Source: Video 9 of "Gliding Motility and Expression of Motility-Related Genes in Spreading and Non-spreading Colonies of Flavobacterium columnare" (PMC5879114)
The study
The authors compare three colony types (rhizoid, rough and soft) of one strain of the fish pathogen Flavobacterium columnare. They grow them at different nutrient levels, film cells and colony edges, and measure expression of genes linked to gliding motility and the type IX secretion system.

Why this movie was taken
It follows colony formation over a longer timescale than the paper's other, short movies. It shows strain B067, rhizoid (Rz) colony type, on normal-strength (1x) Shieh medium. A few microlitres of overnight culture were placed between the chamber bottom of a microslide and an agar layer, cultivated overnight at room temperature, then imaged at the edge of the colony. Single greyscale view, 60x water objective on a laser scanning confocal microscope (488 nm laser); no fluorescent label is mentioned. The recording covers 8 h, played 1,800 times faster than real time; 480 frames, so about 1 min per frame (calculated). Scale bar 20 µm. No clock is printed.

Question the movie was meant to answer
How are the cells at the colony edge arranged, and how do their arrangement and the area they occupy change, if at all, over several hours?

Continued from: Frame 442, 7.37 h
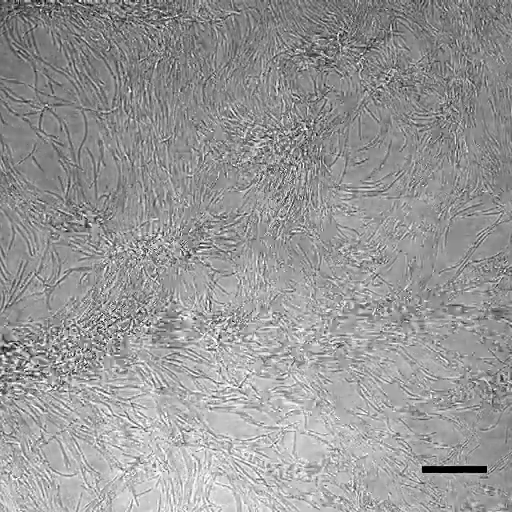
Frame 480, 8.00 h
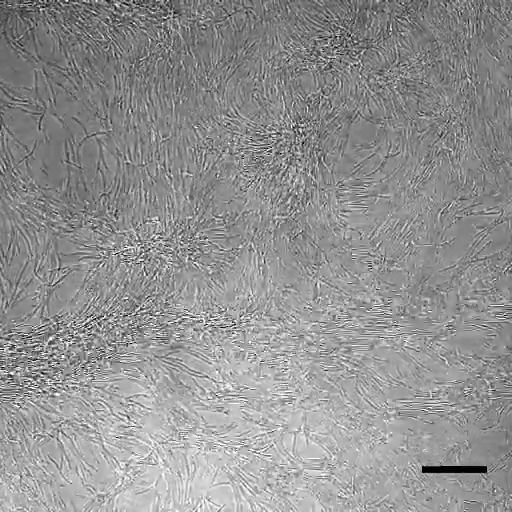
Cells are still trading places between crowded junctions and neighbouring files, with little net filling of the remaining pockets. The dense left junction stays packed to the end. Rods just beyond its outer end lie roughly along the front, but they already did so at 7.37 h, so this interval does not show cells leaving the junction. The small crowded patch above the band loosens into separate rods, mostly after 7.58 h, while the central junction keeps its radiating rods. In the sparse left pocket the Y of rods holds: its two upper arms meet at the same point at 8.00 h, although the cells below them come and go. A contact can thus last well over an hour without recruiting a junction. The curved files lining the pocket beside the central finger are replaced by scattered rods. The fine parallel stripes at 8.00 h are a video artefact, not cell alignment.

Over 8 h, gliding turned thin branching files into a network of loops and then a nearly continuous, still mobile layer. Division supplied some of the cells, since a few stationary rods visibly lengthened and parted, but its total share cannot be separated from immigration here.

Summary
Unlabelled *Flavobacterium columnare* rods colonise the thin space under agar mainly by gliding together. In the related *F. johnsoniae*, a proton-powered motor moves surface adhesins delivered by type IX secretion (PMC8986121); this movie shows movement, not that machinery. At 0.00 h, thin branching files and detached groups form a sparse edge. Through 1.14 h, cells make and break contacts within minutes, reverse and merge into bundles, while the foremost tips gain little. From about 2.1 h, streams enter from a flank outside the field and advance at roughly 1–2 µm per minute, with bursts of 15–20 µm within four minutes at 3.91–4.04 h. Sideways links close loops around empty ground by 3.74 h. The flank streams leave the field by about 5.1–5.2 h, and followers fill most remaining gaps by 5.90 h. Until 8.00 h, cells mainly trade places between crowded junctions and neighbouring files. A few stationary rods lengthen and appear to divide, so growth adds cells, but the advances are too fast for it.

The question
The movie answers this clearly for arrangement and partly for area. Edge cells lie side by side and end to end in files (0.00 h), join into bundles (1.14 h), then form a looped network of streams (3.74 h). By 5.90 h a nearly continuous layer of aligned rods, with open pockets and crowded junctions, covers most of the field; at 8.00 h it persists in changed local patterns. The ground covered by cells rises from about 6% of the field at the start to about a sixth at 2.1 h, a third by 3.7 h and well over half by 5.0 h, in bursts and unevenly, with little net filling after 5.90 h. Later expansion is unmeasurable because the margin has left the field. Changing exposure makes density unreliable, and immigration cannot be separated from division. One field gives no comparison with other colony types.

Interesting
1. Cells crowd into speckled junctions where streams meet, and the dense left one spreads along its feeding band of aligned rods (5.44–7.37 h). Rods may tilt or stack there, perhaps as a first step toward a multilayered colony. I am moderately sure of the crowding, less of the stacking, and exposure changes make its reversal uncertain. Z-stacks of fluorescent cells would test it.

2. Leading groups hold position when their followers leave, and the long finger advances about 9 µm after its neck refills (3.57–3.74 h). Followers may push, or add adhesive contacts. The sequence is clear but the cause uncertain, because the lower group's tip also gained about 3 µm with a thin neck (3.77 h). Laser-cutting necks and tracking labelled cells would help.

3. Some rods stay fixed while neighbours glide past, yet they grow. One lengthens from about 6 to 10 µm and parts into two near its middle (1.35–2.15 h); another lengthens from about 8 to 12 µm, folds at mid-length and comes apart (3.8–5.7 h). Such cells may be anchored or poorly motile, but they are not dead; in this strain's rhizoid type, short filaments tie cells to surfaces and to each other (PMC4094633). I am fairly sure of the lengthening, less that every parting is a division. Single-cell tracking with a membrane dye and adhesin labelling could test both.

